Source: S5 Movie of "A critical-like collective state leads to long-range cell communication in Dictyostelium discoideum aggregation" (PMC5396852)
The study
The authors build a multiscale model of starved Dictyostelium cells, which signal to each other with secreted cAMP, and compare it with recorded time-lapse movies, measuring cell positions, directions of movement and correlations between cells.

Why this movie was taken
It is one of the experimental recordings used to test the model. Axenic cells expressing the cAMP FRET sensor Epac1camps were starved for 4–5 h, plated on hydrophobic agar and imaged by wide-field epifluorescence; 16 fields are combined, about 1.2 x 1.2 mm. About 10% of the cells also carry a red marker (mRFPmars, "TRED") so that individuals can be tracked. Two panels: left, grey, probably the CFP channel of the sensor-expressing population (not labelled); right, red, the TRED subpopulation, presumably the same field. Cells can move in and out of the field. Printed clock, apparently h:min:s, from 00:00:00 to 10:21:24 in the last usable frame; frame interval not stated, no scale bar.

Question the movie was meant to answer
How do the distribution and movement of starved cells change over time, across the whole population and in the marked subset?

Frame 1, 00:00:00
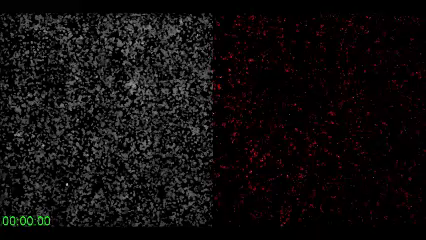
Starved Dictyostelium amoebae survive by giving up solitary life and gathering into a multicellular body. In this species, starvation switches on the cAMP receptor cAR1, the adenylyl cyclase ACA and secreted phosphodiesterase. A cell that senses cAMP makes and releases more, then adapts while phosphodiesterase clears the signal, so pulses a few minutes apart relay outward as waves. Each cell crawls up the rising front, toward the source, and cells that meet can follow one another head to tail in streams. The experiment asks how such local signalling reorganises a whole population, with the TRED-marked minority making individuals traceable in the crowd. Epac1camps reports cytosolic cAMP as a FRET change, so the sensor fluorescence in one channel mainly shows here where the cells are.

After 4–5 h of starvation these cells are probably already competent to signal, but they have not yet aggregated. They form a dense, nearly even carpet of single cells and small irregular clusters with narrow gaps, and no streams or mounds. The few denser, brighter patches could be chance crowding, early contacts or nascent centres. The marked panel is too dim here to show how the TRED cells are spread. One frame cannot reveal whether cells are moving or cAMP waves are passing.

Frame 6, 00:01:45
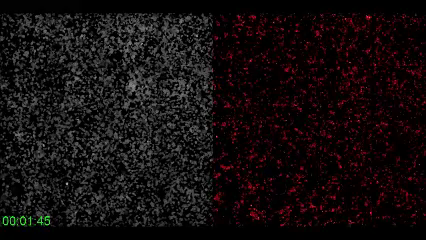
The population has not begun to gather: its carpet of single cells and small clusters keeps the same overall density, the larger gaps and the densest patch stay where they were, and no streams or shared direction of movement appear. This is expected after 105 seconds. Starved Dictyostelium typically crawl at roughly 10 µm per minute, so each cell could move only one or two body lengths, and early cAMP waves usually recur every six minutes or so, longer than this interval. Cells may well be shuffling locally, but individuals cannot be matched reliably between these frames.

Marked-panel spots appear over nearly the whole field. Neither division, nor new mRFPmars synthesis and maturation, nor immigration could add marked cells so quickly without changing the carpet, so the gain probably comes from exposure or video processing. Until the panel's level settles, its spots cannot be counted as TRED cells or used to judge how evenly they are mixed.

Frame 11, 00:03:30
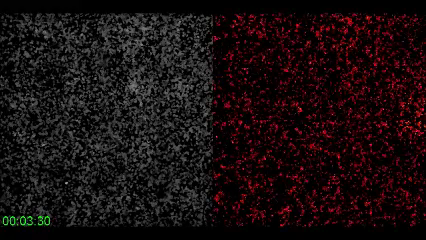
The population is still at the pre-aggregation stage: the amoebae remain an even carpet of single cells and small clusters, with no streams, shared orientation or growing centre. The densest patch has neither tightened nor drawn in its neighbours, so nothing yet marks it as a nascent centre. Small gaps look slightly rearranged, which would fit individual cells crawling locally, but the differences are too fine to separate from image noise. Only three and a half minutes have passed, less than one typical early cAMP wave period, so cells could already be signalling and making short chemotactic steps without shifting local density.

Marked-panel signal rises again over most of the field, which still looks like a change in detection. It also rises most in one patch at one border, where the whole population shows no matching crowding, so marked cells are not converging there. A field-wide change in detection would not by itself single out one border. Uneven signal in so dim a panel could explain the patch, but so could the start of a cAMP response in cells that stay in place, if the panel carries sensor signal.

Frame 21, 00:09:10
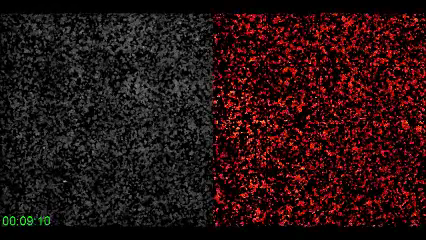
A cAMP wave probably crossed the population in this interval. In the marked-cell panel a band of strongest signal starts at the side I flagged last time, reaches mid-field by about 7 minutes and nears the opposite side now. That is roughly 1 mm in under 6 minutes, or 150–200 µm per minute: far too fast for crawling cells, but within the range known for relayed cAMP waves. The carpet shows no matching band of density, so a signal passed from cell to cell while the cells largely stayed put. If so, the source lies toward the side where the band began.

mRFPmars does not sense cAMP, and far more than 10% of cells seem lit, so this panel may carry a sensor-derived signal. My detection or encoding explanation therefore looks incomplete, although signal staying high behind the band suggests some general brightening too. Drifting illumination remains possible; a repeat wave would settle it. No streams or centres have formed.

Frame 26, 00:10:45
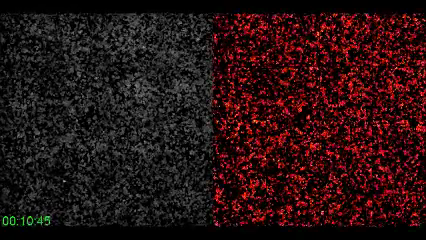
The amoebae have returned to an even, quiet state after the probable wave: the band that neared the far border at 09:10 has left the field, signal is now almost uniform, and no second front follows in these 95 seconds. Losing the band is what a single passing cAMP wave should do, because relaying cells adapt and cannot fire again for some minutes. The level that remains high is more likely the panel's general brightening than lasting cAMP. One passage is still thin evidence, and a repeat wave would settle it.

The cells still hold their ground: several small clusters of marked-panel cells, and the gap beside one of them, stay in place, so any net displacement is at most about a body length. That fits short, poorly coordinated steps before aggregation. Single cells between the clusters cannot be followed, and no stream, shared heading or tightening centre appears.

The central gap occurs at the same place in both panels, which supports their showing the same field. The marked panel outlines much of the whole carpet, so it probably includes signal from more than the 10% TRED minority. cAMP binding lowers FRET in Epac1camps and should brighten CFP, but the carpet changes by only a percent or two, too little to confirm a response.

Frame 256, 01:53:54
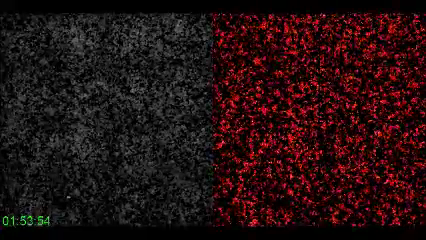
The population now relays repeated waves, though it has not yet aggregated. Seven fronts follow the first, peaking near 00:28, 00:46, 01:00, 01:11, 01:25, 01:36 and 01:45, so the gaps shorten irregularly from about 20 minutes to 9–14. Fronts begin at different places inside the field or at its borders, sometimes at two foci at once, so no fixed pacemaker has emerged. At 01:43 signal was concentrated in a patch near mid-field. By 01:45 it had spread in all directions, by 01:47 it was strongest near the far edges with cells behind already dimmer, and by 01:50 the field was quiet. That is roughly 220 µm per minute, so excitation passed between cells that stayed in place. Dimming behind the front fits the adaptation and cAMP breakdown expected after each pulse.

Drifting illumination would not produce spreading rings from changing origins, so the panel probably carries a cAMP-sensor readout. The carpet itself brightens by only about 2% just behind each front.

No new wave has started by 01:53:54. The carpet is no patchier overall than at the start, although the old central gap is less distinct, suggesting local rearrangement. One denser patch lies near the last wave's origin, perhaps a nascent centre, but no streams converge on it.

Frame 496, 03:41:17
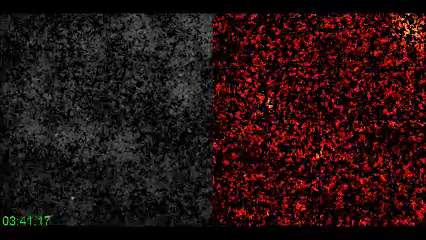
The population has begun to gather. Since 01:53 the even carpet has given way to several broad, loose crowds of cells with sparser areas between them, and its large-scale unevenness has risen by about a third. The crowds hold their places from 03:30 to 03:41, although their peaks look softer at the end. This is probably early aggregation: each passing cAMP wave lets cells take a short chemotactic run, and many runs add up to a local excess. No streams or compact mounds are visible, and the marked panel does not clearly repeat the crowding.

Signalling is now stronger, nearly field-wide and regular: ten waves cross the field in this interval, about every 10–11 minutes. Most begin in the quarter of the field around one corner, often with a second or third focus elsewhere, so several sources, or fronts entering from outside, still compete. In the last full wave, cells were quiet at 03:30, lit by 03:32 in a central-to-side region and separately in that corner, almost all lit by 03:34, and quiet again by 03:37. The same corner lights again at 03:41, with two tiny foci mid-field. The corner focus lies in one of the densest crowds, the other two less clearly, so crowds and pacemakers are only beginning to coincide.

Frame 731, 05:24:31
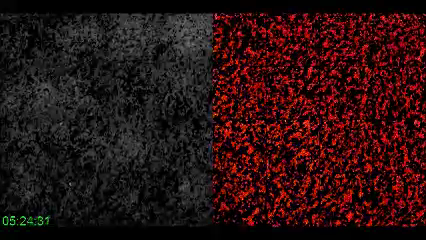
The corner and the border beside it have become a persistent wave source. Ten waves peak in this interval, about every 10–11 minutes, and nearly all begin in the crowd at that corner or in its neighbour along the border; extra foci elsewhere still fire in some of them. The last starts at the corner: cells there are mostly quiet at 05:14, excited by 05:15:40, and relay the signal diagonally to the opposite corner by about 05:21, at roughly 250 µm per minute. Cells behind the front dim in order, as adaptation and cAMP breakdown predict, and the field is nearly quiet at 05:24. Most origins now lie in the densest part of the carpet, which strengthens the link between crowd and pacemaker, though stitching brightness could exaggerate it. A source just outside the field could also feed the corner.

The cells have also rearranged. The even carpet has coarsened into short clumps and chains with wider gaps, probably as cells meet and begin to follow one another. From about 05:00 the chains turn from no clear preferred direction to point toward the source corner over much of the field, which fits early head-to-tail alignment. Local patterns also last longer between waves, so cells probably wander less, although video compression may contribute. No continuous streams or mounds have formed.

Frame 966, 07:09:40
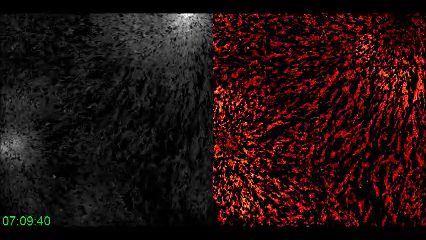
The population has entered true aggregation, divided between two centres on the field's borders. One lies near the corner that launched the 05:15 wave, which strengthens the crowd–pacemaker link; the other is on an adjoining side. Between about 06:05 and 06:50 smaller crowds near the far border also fired, and alignment toward the corner weakened for a time, as competing sources would cause. By 07:09 only two foci remain, alignment is stronger than before, and the sensor-expressing cells form a dense, bright crowd at each centre, with clumps drawn into radial chains and short streams and sparse ground between the territories.

Each centre sends out its own waves, so one source does not yet pace the whole field. The corner centre fires near 06:50, 06:59 and 07:06, every 7–9 minutes; the side centre fires near 06:53 and 07:06, about 12–13 minutes apart, so the corner is the faster pacemaker. Its fronts now travel at roughly 150 µm per minute, slower than the 250 seen earlier. In other work, shorter periods slow cAMP waves because cells recover less between pulses (PMC10027319).

Head-to-tail chains probably form as polarised cells climb each wave and relay cAMP to those behind, which recruits more cells and reinforces each centre.

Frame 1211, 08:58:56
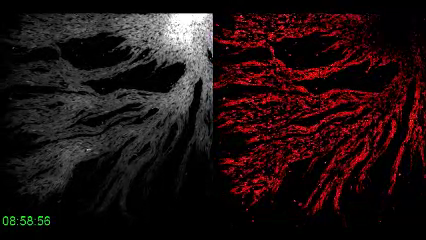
The corner centre has captured the population: nearly all visible cells now lie in broad, branching streams that converge on it, and the side centre has gone as a focus. At first both centres grew and fired. The corner kept pulsing about every 7–9 minutes, and from about 07:30 its fronts swept to the opposite border while the side centre no longer led waves there. The side crowd was densest near 07:24, loosened from about 07:40, and had lost most of its excess by 08:19 as it drifted inward. The dense patch inward of the old side centre is probably that crowd, drawn along. In other work, faster pacemakers override or entrain neighbouring territories (PMC10027319), which fits the corner's shorter period here.

Recruitment has emptied the ground between streams and along the far border. At about 10 µm per minute, a cell could cross most of the field in this time. In other work, ACA carried to the rear of polarised cells supports relay from head to tail in streams (PMC5445419).

Waves are easy to follow until about 08:00 and too faint by about 08:30. Over the last 11 minutes the streams keep their layout, and no clear wave front can be followed. The marked panel is dark where cells are densest, so it cannot be a simple count of TRED cells there; signal processing is a likely cause.

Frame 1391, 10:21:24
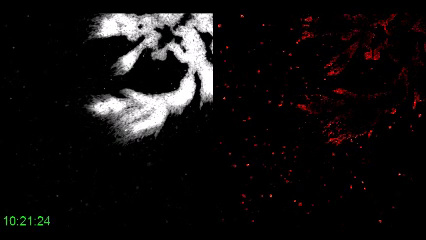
The aggregate is drawing in its streams: the far ground has emptied and nearly all cells are packed into a few thick arms around the corner. Stream tails have withdrawn by roughly 400–580 µm since 08:58, about 5–7 µm per minute, near crawling speed. The old dense patch near the side centre is gone, probably absorbed into the lower arm. From 10:08 to 10:21 most frayed ends recede only about 2.5–4 µm per minute, the lowest arm a little faster, perhaps because crowded, adhering cells queue behind those ahead.

The corner crowd is no longer solid: gaps split it into strands with a small lobed clump, so cells may be condensing locally or moving to a centre beyond the border. No compact mound is visible, and no clear wave can be followed.

Isolated marked-panel spots dot the vacated ground, and about four in five stay within a cell's width over the last 13 minutes, suggesting cells that failed to respond or died, or debris. In other work, 2–3% of suddenly starved cells, and up to 15% under more natural starvation, stay solitary, but those cells are alive and motile (PMC4184345), so immobility favours dead cells or debris for most of these spots.

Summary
Starved Dictyostelium cells gather by relaying cAMP: a cell that senses a pulse releases its own, adapts, and crawls toward the source. From 00:00 to about 02:00 the cells formed an even, disordered carpet, yet a probable cAMP wave crossed them between 00:03 and 00:09, and seven more followed by 01:45, at about 200 µm per minute and from changing origins. Signalling therefore preceded gathering. From 02:00 to 05:20 waves recurred every 10–11 minutes; loose crowds had appeared by 03:41, and waves came to start in the crowds at one corner and its border. Cells wandered less after about 03:30–04:00 and began to align toward that corner near 05:00. Rival foci weakened this alignment around 06:30. At 07:09 two centres had radial chains around them. The corner pulsed every 7–9 minutes, the side centre every 12–13; from about 07:30 corner waves crossed the whole field. By 08:58 the corner held almost all visible cells in branching streams, probably through chemotaxis and relay reinforcing each other; the movie does not test adhesion. By 10:21 the streams had shortened into thick arms, a gap had opened within the former crowd, and no finished mound was visible. In the frames that follow, up to 15:21, the arms break into separate rounded masses by about 12:00–12:40 and then hardly change.

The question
The movie answers partly. For the whole population the redistribution is clear: uniform at 00:00 and 01:53, loosely crowded at 03:41, aligned toward a corner by 05:24, radially aligned around two centres at 07:09, and packed into streams leading to one corner by 08:58–10:21. Local wandering becoming directed movement is supported by longer-lasting local patterns and by field-wide orientation, although compression may exaggerate the first. The marked subset is not answered. Its panel repeats the texture of the whole carpet, flashes with waves and is dim where cells are densest, so it does not cleanly report TRED cells. Individual paths and correlations require tracking, and cells cross the borders.

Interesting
1. The side centre launched its own waves at 06:53 and 07:06, stopped leading waves by about 07:30, and its crowd dissolved inward by 08:20. The faster corner pacemaker probably entrained its cells, as faster centres do in other work (PMC10027319). The loss and the period difference are clear; the cause is inferred. Periodic cAMP release, by micropipette or light, at one centre would test this.

2. Corner waves slowed from about 250 to 150 µm per minute between 05:15 and 07:00, while the field's period first lengthened from about 10.7 to 12.5 minutes (05:24–06:45) and then fell to about 8–9. Incomplete recovery between pulses could explain the slowing, but so could wave curvature or changing cell density. Confidence is moderate. Imposing different pulse periods with calibrated FRET imaging would separate these.

3. Isolated, mostly immobile spots remain scattered over vacated ground at 10:21. Living solitary cells usually keep moving (PMC4184345), so dead cells or debris are more likely for most; confidence in their identity is low. Viability staining, a cAMP challenge and refeeding would distinguish these.

